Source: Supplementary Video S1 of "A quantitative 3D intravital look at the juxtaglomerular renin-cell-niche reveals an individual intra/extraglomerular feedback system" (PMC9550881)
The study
The authors use two-photon microscopy through an abdominal imaging window to follow labelled renin cells at individual glomeruli in living, anaesthetised mice over several days, in healthy glomeruli and after a small laser injury inside the glomerulus.

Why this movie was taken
It shows the uninjured condition, labelled "healthy glomerulus I". The mice are female mRen-rtTAm2/LC-1/tdT; doxycycline plus enalapril for 21 days, then 7 days of washout, leaves renin-lineage cells marked with tdTomato. The frames are 3D renderings, not raw fluorescence: red is a surface made by intensity threshold from the tdTomato signal of renin cells of the juxtaglomerular apparatus; the transparent white shell is the computed glomerular border. Stacks were drift-corrected and aligned. The printed clock runs from T0 to 91.50 h. Mice were imaged in sessions of about 3 h at least 12 h apart, so time steps are probably uneven. Scale bar 15 µm.

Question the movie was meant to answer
What do the shape, extent and position of the renin cells do over time in a glomerulus that has not been injured?

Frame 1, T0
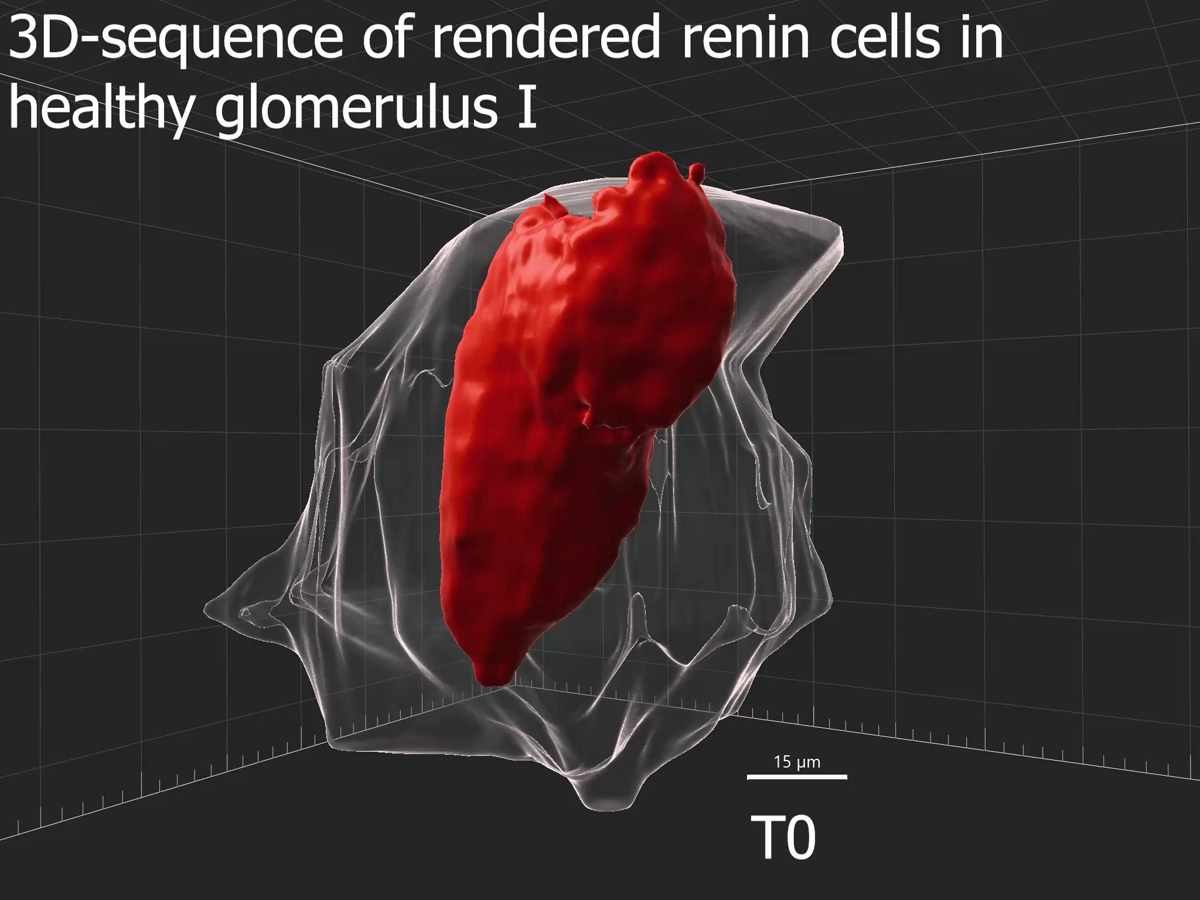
Renin cells are modified smooth muscle cells in the wall of the afferent arteriole, where it enters the glomerulus at the vascular pole. They normally release renin when perfusion pressure falls, when the macula densa senses low salt, or when sympathetic nerves fire, and so drive angiotensin II production. Enalapril blocks that production and lifts its feedback brake, which in other work recruits more arteriolar cells to make renin; this probably enlarged the population labelled here. Because LC-1 carries the Cre that doxycycline switches on, tdTomato is a permanent lineage mark: it reports that a cell had an active renin promoter during treatment, not that it makes renin now. After washout, any spread of signal should therefore come mainly from labelled cells growing, moving or dividing. In other work with the same renin driver, labelled cells stayed in the afferent arterioles at baseline and entered the tuft as mesangial cells only after injury [PMC5957372]; this movie asks what they do without injury.

At T0 the renin cells form one compact, elongated group about 85 µm long and 35 µm wide, tapered at one end, with a bulky lobe and small knobs at the other, where it slightly overshoots the glomerular border. No vessel is drawn, so I infer the vascular pole from that overshoot. The shape suggests cells packed along an arteriole, but the thresholded surface merges neighbours, so cells cannot be counted, and this single view leaves their depth relative to the capillary tuft unresolved.

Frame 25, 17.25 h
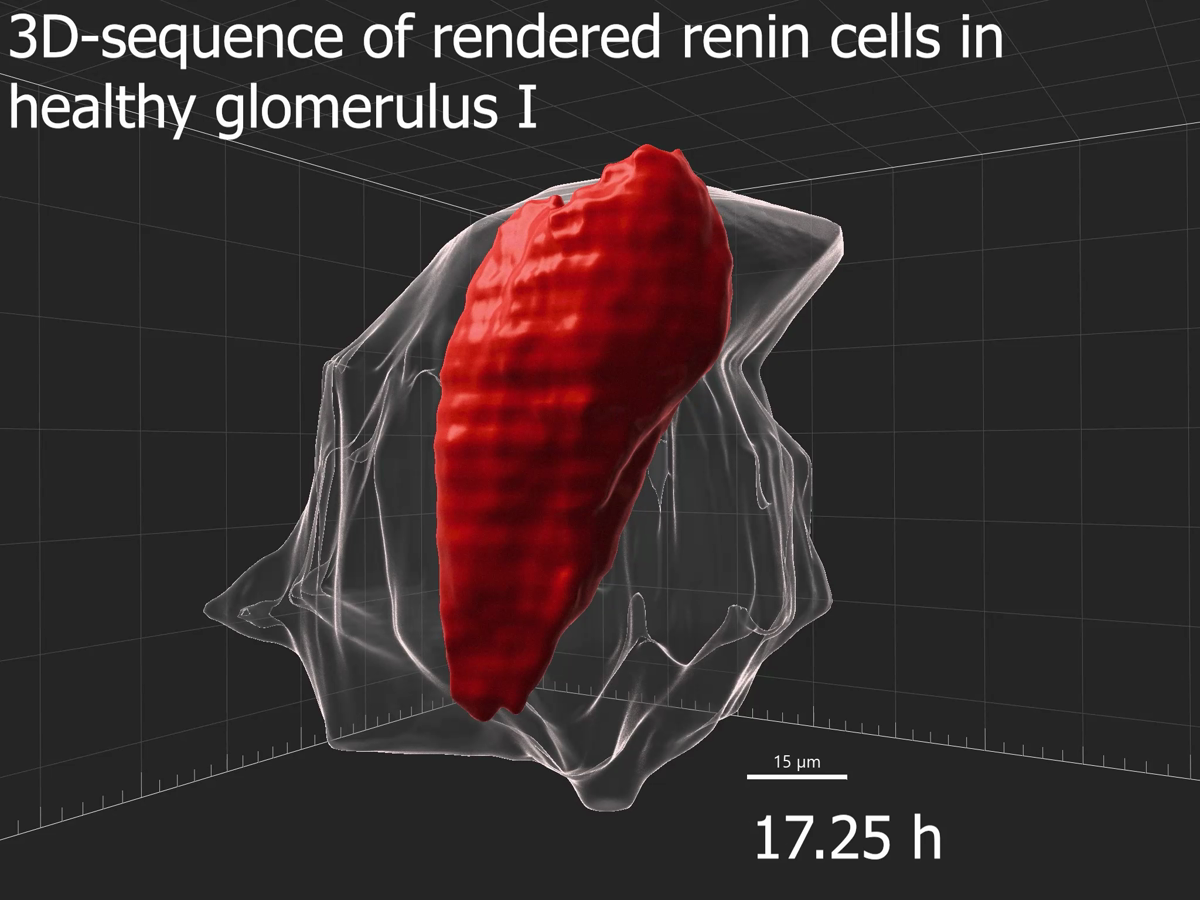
The renin cells keep their place and overall form over 17 h: they remain one elongated group from the vascular-pole overshoot to the tapered end, with no labelled cell visibly leaving it. This is what a settled, uninjured arteriolar population should do.

The overhanging lobe and its small knobs merge into a smoother outline. That smoother form replaces the first one almost at once, while the clock still reads T0, so the readings do not say whether it is a second early stack or already the next session; it cannot be dismissed as too early for overnight change. Brief changes in arteriolar tone or perfusion could contribute, but stack-to-stack differences in motion, signal or threshold are at least as likely. The tapered end then becomes blunter and reaches about 5 µm further than at T0, less than a typical cell length, and the group's projected area grows by about 9%. Slight cell spreading or arteriolar stretch could do this, but so could faint tdTomato crossing the threshold; it does not establish migration or division. The regular cross-ridges probably reflect optical sectioning or breathing, not wrapped smooth muscle cells.

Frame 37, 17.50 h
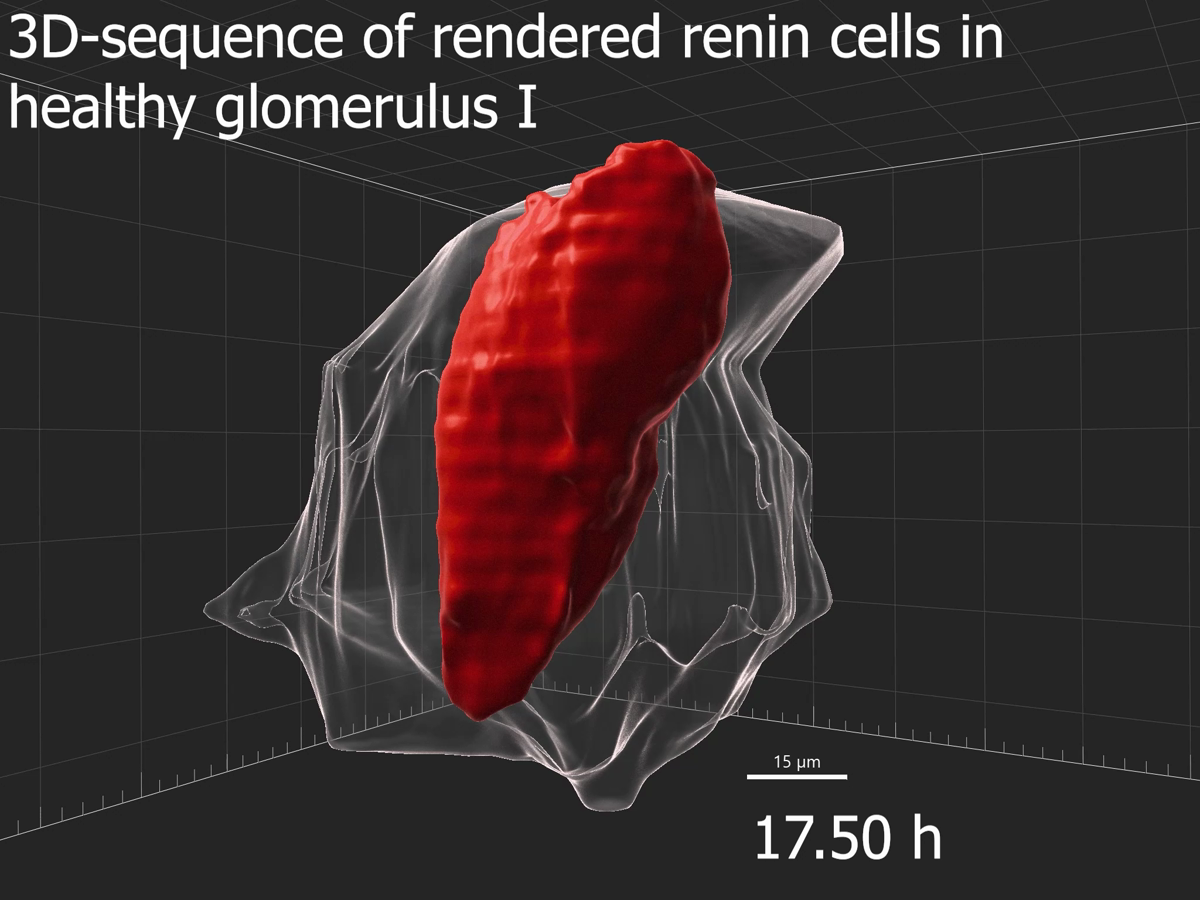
The renin cells hold their position over these 15 minutes, still forming one continuous group from the vascular-pole overshoot to the tapered end, with no labelled cell separating or extending into the tuft. The tapered end becomes smoother but reaches about as far as before. The extension seen overnight therefore appears in two successive stacks, making a one-stack error less likely, though signal or alignment differences shared across the session remain possible.

The group's contour changes modestly: its outer end becomes broader, and a low bulge of about 2-3 µm appears on the flank facing the middle of the glomerulus. This is too small and quick to suggest division or relocation. Contraction or relaxation of the arteriolar wall could shift cells this far, but so could breathing or threshold noise, and vessel diameter is not shown. These short-term fluctuations give a rough yardstick: similar multi-day changes would be weak evidence for renin-cell migration.

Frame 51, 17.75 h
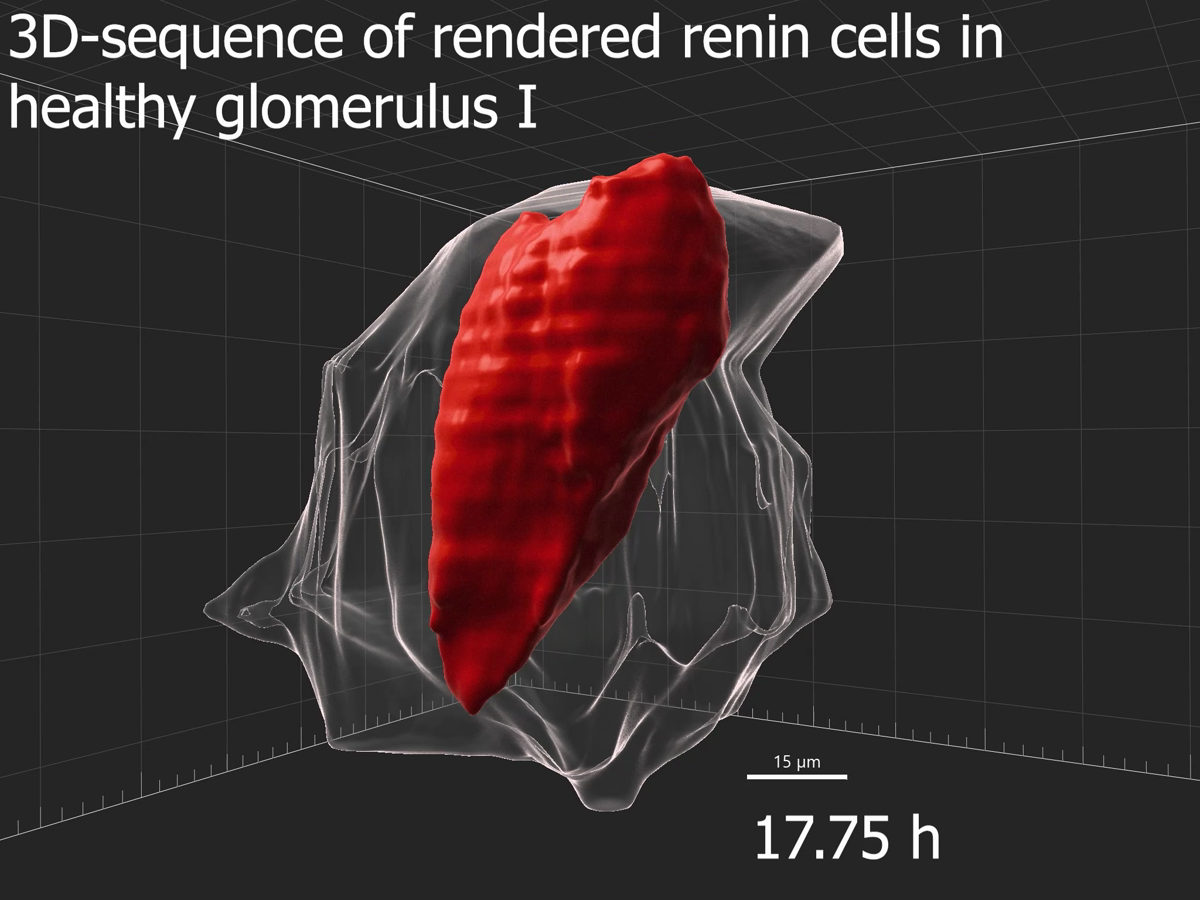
The renin cells stay anchored at the vascular pole for another 15 minutes, as one continuous group with no labelled cell detaching or entering the tuft. Their outer end draws back by about 2 µm and the notch between its two lobes deepens, while the inner end narrows to a point without losing reach. The low bulge on the flank facing the middle of the glomerulus largely flattens, so it was a passing contour change rather than the start of a cell process or outgrowth.

Some of this could be the arteriolar wall moving. In other work, myogenic responses and tubuloglomerular feedback make afferent tone oscillate over seconds to tens of seconds, so stacks taken 15 minutes apart would catch the wall in arbitrary phases. Slightly weaker tdTomato at the thinnest edges would also trim the thresholded surface, and the rendering cannot separate the two. The persistent inner reach, now in three stacks, suggests a stable position within this session, not continuing advance.

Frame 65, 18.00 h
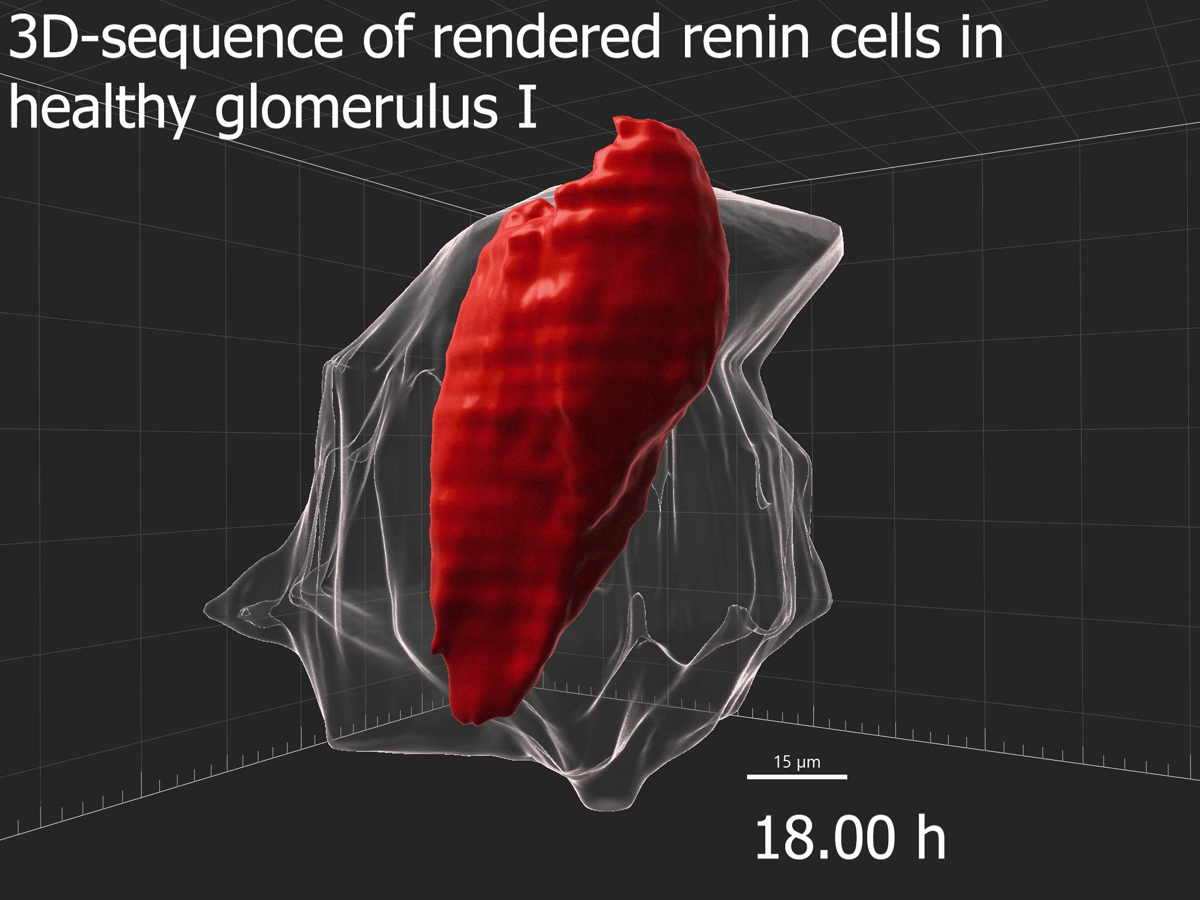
The renin cells stay in one continuous group at the vascular pole, but their outer end now reaches about 6 µm farther out, away from the tuft. The inner end holds its reach and turns blunt again, so its pointed form at 17.75 h was transient. With one end fixed and the other extended, the labelled region has lengthened in this view rather than shifted as a whole, which argues against simple drift.

The extension is already complete when 18.00 h first appears. Under that same reading, a small knob on the lower lobe sinks back and the outer tip narrows and retreats slightly. Migration would have to exceed 20 µm per hour, implausibly fast for these mural cells, and division would not act so quickly. More likely, arteriolar wall movement or brighter tdTomato brought already labelled upstream cells above threshold. The earlier 2-3 µm yardstick was too small: short-term variation here reaches about 6 µm.

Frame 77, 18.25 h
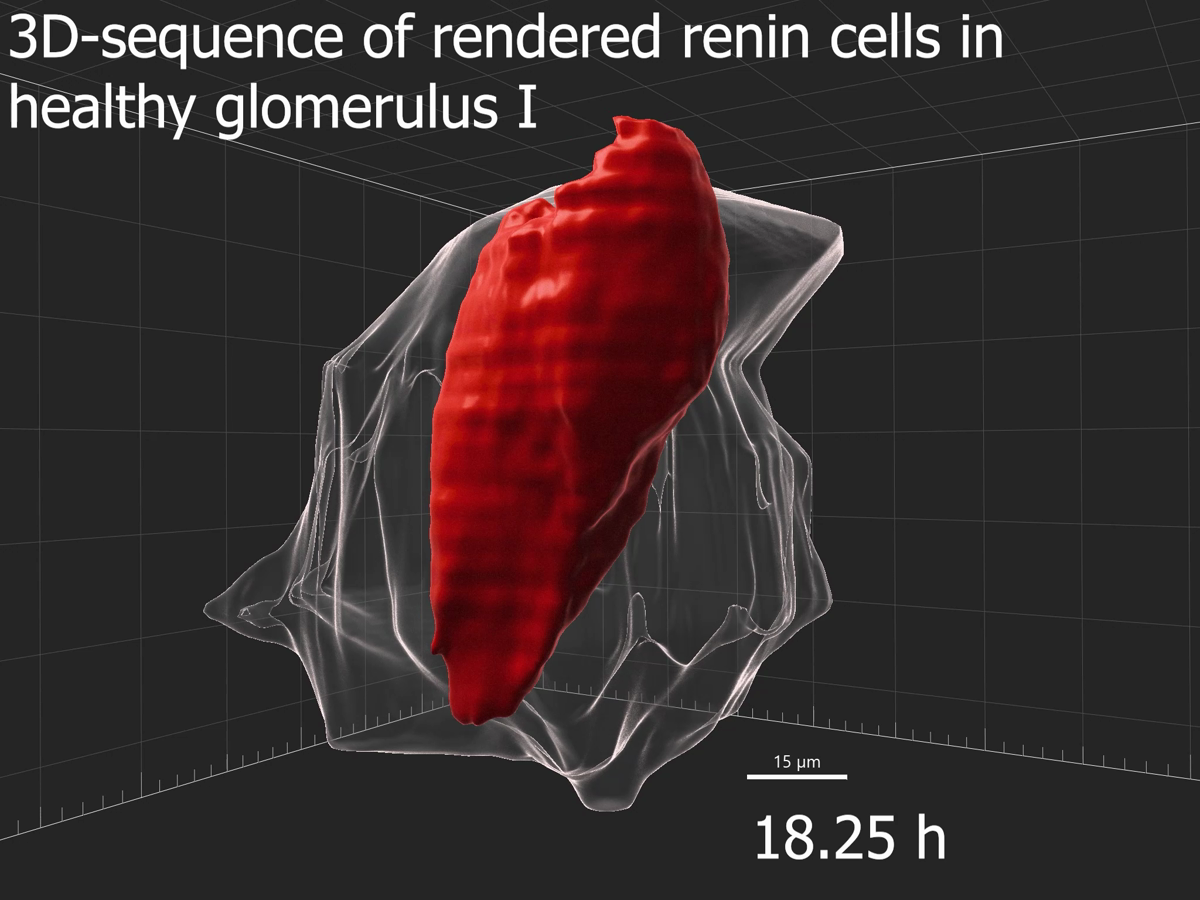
The renin cells show no change between these two clock readings: they remain one continuous group, with the outer end still extended beyond the vascular pole and the inner end blunt. Even the fine surface ridges match, which is unlikely for two separate stacks of a breathing, perfused kidney. The same computed surface is being shown under both readings, so this match is not independent evidence that the cells or the arteriolar wall held still for 15 minutes, nor does it confirm the roughly 6 µm extension in a further stack.

This surface replaced the previous one just before the printed clock advanced. The small knob sinking and the tip narrowing seen under 18.00 h may therefore be the real 18.00-to-18.25 h difference. That change was small and left every labelled cell in the group.

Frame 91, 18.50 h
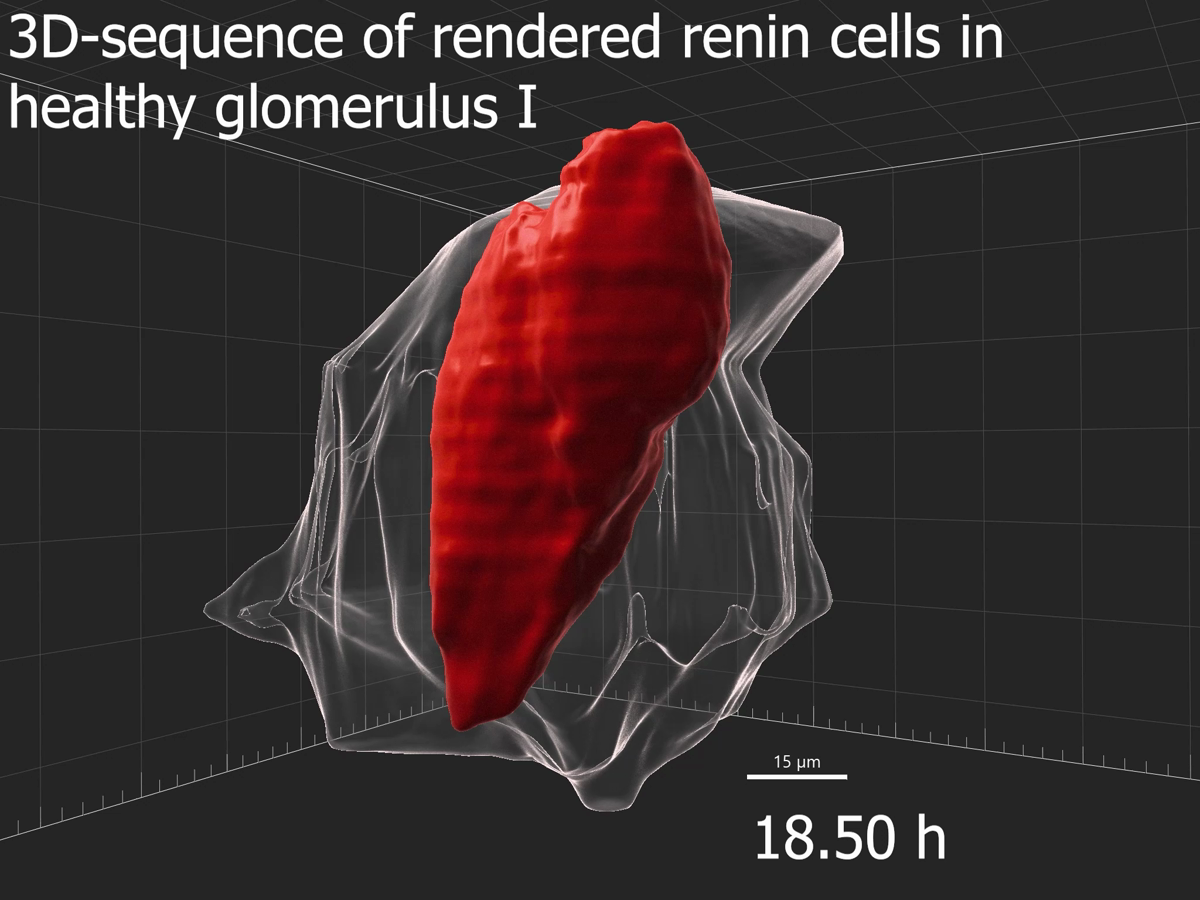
The renin cells remain one continuous group at the vascular pole, and their outer extension now persists through further distinct surfaces. That makes a one-stack error less likely, and fast oscillations in afferent tone alone would not readily hold the group at this length. A slower shift in vessel tone, perfusion or tdTomato detection could, but the rendering cannot tell these apart.

Within that longer outline, the outer end first splits into two small peaks, then rounds into one broad cap about 2 µm shorter. The inner end narrows to a point again, with almost unchanged reach. The peaks are probably the uneven edge of detectable signal rather than cell processes, since they come and go; no labelled cell separates or enters the tuft.

Both shapes appear while the clock reads 18.50 h, supporting the suspicion that surfaces can switch before the printed time, so the rounded cap may belong to the next stack.

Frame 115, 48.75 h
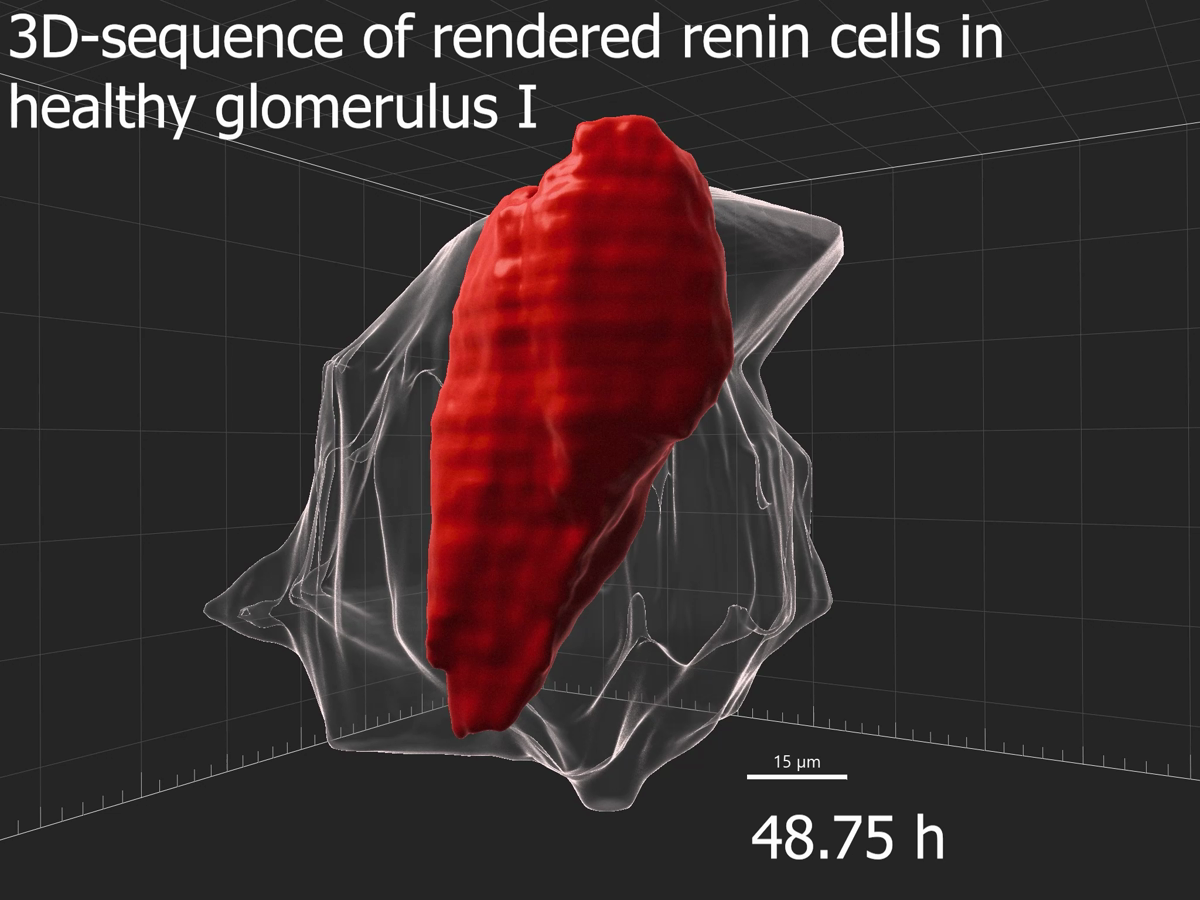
The renin cells stay at the vascular pole across about 30 h and into a new imaging session, still as one continuous group with no labelled cell separating or spreading into the tuft. Their outer extension survives this gap, so a passing change in arteriolar tone becomes a weaker explanation for it. Probably labelled cells already lined that stretch of arteriole and the earlier, shorter outlines missed their dim edge, though slow growth or wall remodelling remains possible.

Within this session, the notch between the lobes partly fills, the flank facing the middle of the glomerulus bulges roughly 3 µm farther along its lower part, and both ends reach only about 1 µm farther. Each step is no larger than earlier short-term changes, but the flank now lies beyond every earlier outline and the projected area is about 25% above T0. The detectable group is therefore growing stepwise rather than only fluctuating. Cell enlargement, division or brighter tdTomato could each do this; migration into the tuft is not shown.

The surface under 18.50 h reappears unchanged under 48.50 h, so the rounded cap probably belongs to the 48.50 h stack; this repeat is not independent evidence of stability, but the distinct 48.75 h surface is.

